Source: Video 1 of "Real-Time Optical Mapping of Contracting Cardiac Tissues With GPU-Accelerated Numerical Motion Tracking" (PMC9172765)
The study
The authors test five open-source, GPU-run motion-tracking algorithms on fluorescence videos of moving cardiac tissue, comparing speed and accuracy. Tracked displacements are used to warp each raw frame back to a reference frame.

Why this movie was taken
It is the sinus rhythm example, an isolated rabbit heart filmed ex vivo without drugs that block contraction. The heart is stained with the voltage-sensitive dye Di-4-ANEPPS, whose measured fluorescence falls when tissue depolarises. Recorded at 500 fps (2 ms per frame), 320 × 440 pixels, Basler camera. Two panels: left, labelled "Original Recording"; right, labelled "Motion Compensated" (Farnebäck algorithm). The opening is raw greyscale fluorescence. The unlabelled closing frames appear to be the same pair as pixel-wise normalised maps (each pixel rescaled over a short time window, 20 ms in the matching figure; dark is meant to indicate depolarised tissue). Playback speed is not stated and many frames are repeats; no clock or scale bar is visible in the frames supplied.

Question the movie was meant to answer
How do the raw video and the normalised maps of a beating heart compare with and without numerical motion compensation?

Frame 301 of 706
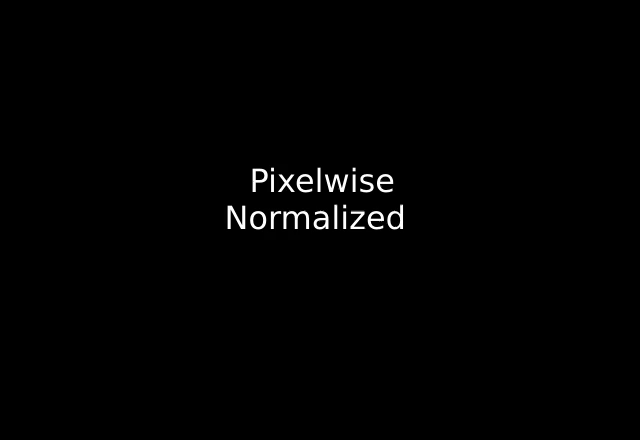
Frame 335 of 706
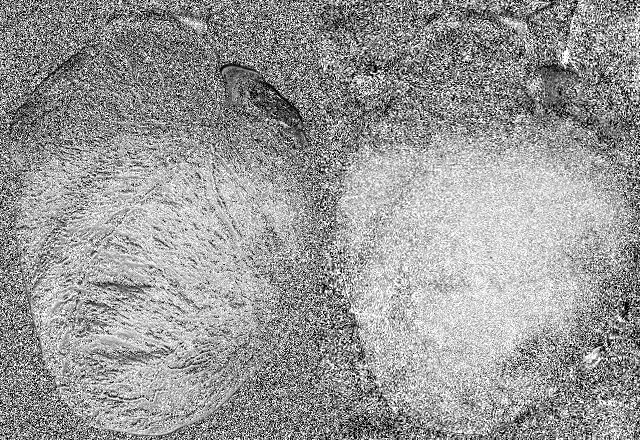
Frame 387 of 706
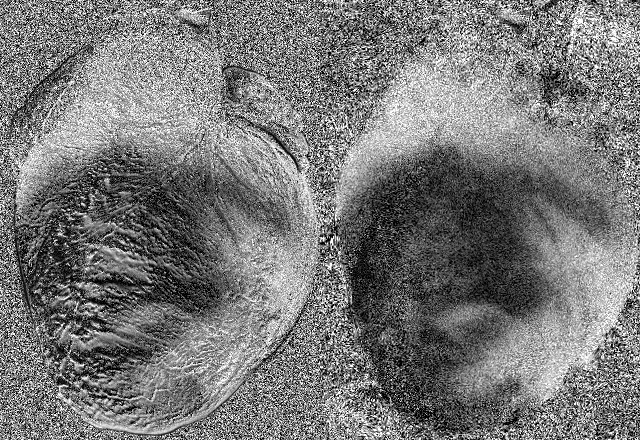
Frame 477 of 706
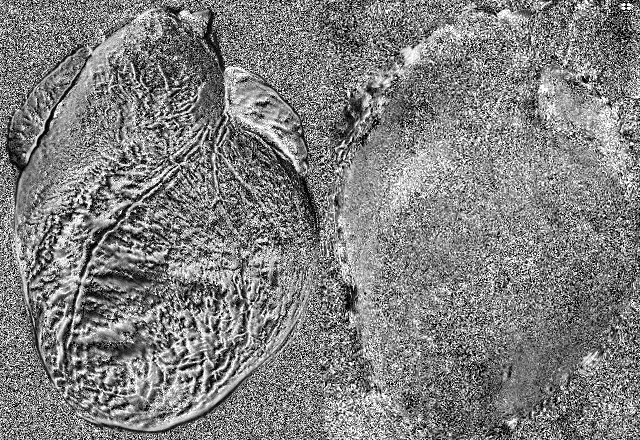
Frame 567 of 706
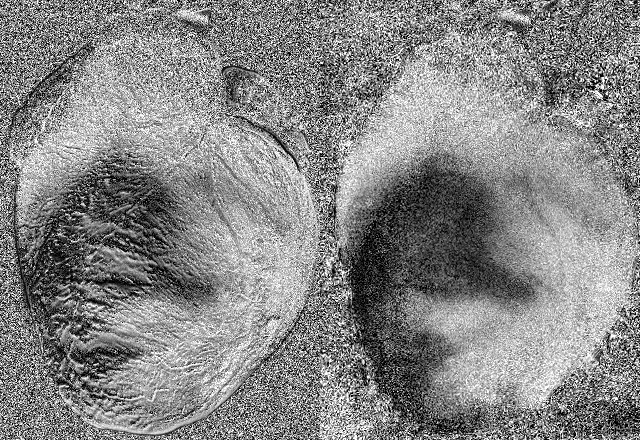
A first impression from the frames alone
The activation contour appears to follow the resting staining pattern: protrusions lie on dim patches, the late wedge on the brightest muscle. Seen: at 379 the central finger lies along the faint dim band that continues from the upper dark patch in raw fluorescence, and the lower protrusion lies on the lower dark patch. The wedge that dims late at 387/567 lies on the brightest muscle between them, and the tongue still dark at 439 begins near the edge of that bright muscle. The two first patches at 359 also lie partly on dim muscle around the vessel. Established: in normal beats ventricular activation generally runs from inner to outer wall, and optical signals are averaged over depth. Inference: where surface dye is sparse, light may come from deeper, earlier-activated muscle, giving apparent early activation. Alternatives are truly faster conduction there, a common perfusion or Purkinje cause, or residual motion across brightness edges. The notes place the finger near a residual streak but do not report this general match, which would change how the epicardial breakthroughs are read. The overlap is judged by eye.

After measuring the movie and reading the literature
Early activation fingers lie on dim muscle bands
In one beating rabbit heart, two finger-like parts of the electrical wave run along dimly stained bands, but elsewhere on the ventricle timing shows no relation to staining, so this is a local overlap of unknown cause and not a general rule.

In a normal beat, excitation reaches this heart's surface beside the diagonal coronary vessel and sweeps the left ventricle. The first reader noticed that early protrusions sit on dimly stained muscle and the late wedge on the brightest, and suggested that dim patches reveal deeper, earlier tissue.

As a general rule this fails. Outside a central window chosen after the fact, timing and brightness are uncorrelated (-0.05), and so is the window's right part (0.00); dim lower-right muscle is among the last to activate. The tests that would decide the cause, restaining and pacing from the opposite wall, cannot be run on this movie.

What remains is a close local overlap, in one heart. The finger's early ridge lies within 5 pixels of the dimmest row in 10 of 14 columns, and the lower protrusion's in 5 of 6; shifted brightness fields reached 10 in 0 of 1500 draws and 5 in 2%. Neighbouring columns are not independent. It is not made by motion compensation, since the uncompensated panel gives nearly the same 1-3 ms leads and displacement is still sub-pixel at the first raw activation frame. Nor is it made by normalisation, since the tongues show in raw fractional fluorescence. Three raw beats share the overall activation order, but their fine-scale match to brightness is near zero. The replay is an exact copy.

The depth explanation is weakened. The darkest patch leads by 1 ms, a faint band by 2 ms and a nearly bright gap on the same finger by 2.3 ms. Deeper averaging should advance the upstroke's foot more than its end; the lead is mostly flat, though the faint band's shrinks at the last level. Sampling is 2 ms, and a fully unstained surface layer would escape this test.

Spread along muscle fibres is not supported either: surface texture agrees with the finger at only 5 of 12 positions. I therefore hold that the early timing is real and leave its cause open between incidental alignment and shared anatomy.

Two of four opened movies could be measured. The same heart in fibrillation gives a weak, irreproducible lead; another rabbit gives no consistent sign.

The paper plots the stained heart and the map (Fig. 4A, 4C) without comparing them; Fig. S8 shows only fibrillation traces. The nearest paper opened, PMC4400155, establishes depth-weighted upstrokes in rabbit heart but makes no dim-patch comparison. This is a useful caution of modest interest.

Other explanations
(1) Depth sampling where surface dye is sparse (the reader's idea), about 15%. For: sign is right; 1-3 ms is within possible transmural delay. Against: lead does not grow with dimming (24% gives 2.0 ms, 51% gives 1.0, 14% gives 2.3). My simple simulation (assumed 0.5 mm/ms) advances the 15% level by 2.6 ms but the 85% level by 0.5 ms, and lengthens the rise by 1.7 ms, when decay depth goes from 0.5 to 1.5 mm; observed leads are nearly flat (lower patch 2.5, 3.0, 3.2, 2.8, 2.4 ms) and rise is 3.48 dim vs 3.17 bright. The faint band does shrink at the last level (1.8 to 1.0 ms), as depth mixing predicts. A fully unstained surface layer would shift the whole upstroke and escape the shape test. Restaining and opposite-wall pacing cannot be run here.
(2) Residual motion or tracking across brightness edges, about 6%. Against: T unrelated to brightness gradients (-0.03, -0.07, -0.02), uncompensated leads agree, frame 13 displacement about 0.4 px (then 2-8 px). For: some uncompensated rows at patch edges differ by 1-1.4 ms.
(3) Normalisation or signal-to-noise bias, about 4%. dF/F is lower on dim pixels (5.1% vs 5.9%), but tongues remain in raw dF/F and after per-pixel rescaling.

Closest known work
Nearest: PMC4400155 (opened at passages): rabbit, transmural microelectrodes plus optical mapping; the optical upstroke is depth-weighted (decay about 2.1 mm, near-infrared dye) and mainly transmural under atrial pacing. Same: the depth mechanism. Differs: dye, no dim-patch comparison. Left as new: only the local coincidence of dim bands with early tongues in one heart.
PMC10952556 (opened at passages): uneven dye loading adds to motion artefact, yet activation maps are comparable before and after correction. Differs: no local lead on dim patches.
PMC10154624 (opened at passages): rabbit Purkinje, papillary and endocardial activation; not epicardial.
PMC7264405 (opened at passages): contracting vs arrested rabbit hearts; no such comparison in passages read.
PMC7957598 (abstract only): Purkinje-myocyte junctions explain the epicardial activation pattern in mouse left ventricle.
PMC4164003, PMC6798176 (abstracts only): scattering and conduction effects on the optical upstroke.

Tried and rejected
Fibre-direction explanation: texture within 20 degrees of the finger at 5 of 12 scripted positions, mostly against. Replay as replicate: bit-identical. Tongue at 439 as independent support: follows late activation. Upstroke midpoint: 0.54 dim vs 0.56 bright, not useful at 2 ms sampling. Brightness-gradient model: gradients do not explain T. Fibrillation lag map: not reproducible. Video 9: sign inconsistent. Conduction speed not computed: no scale bar.

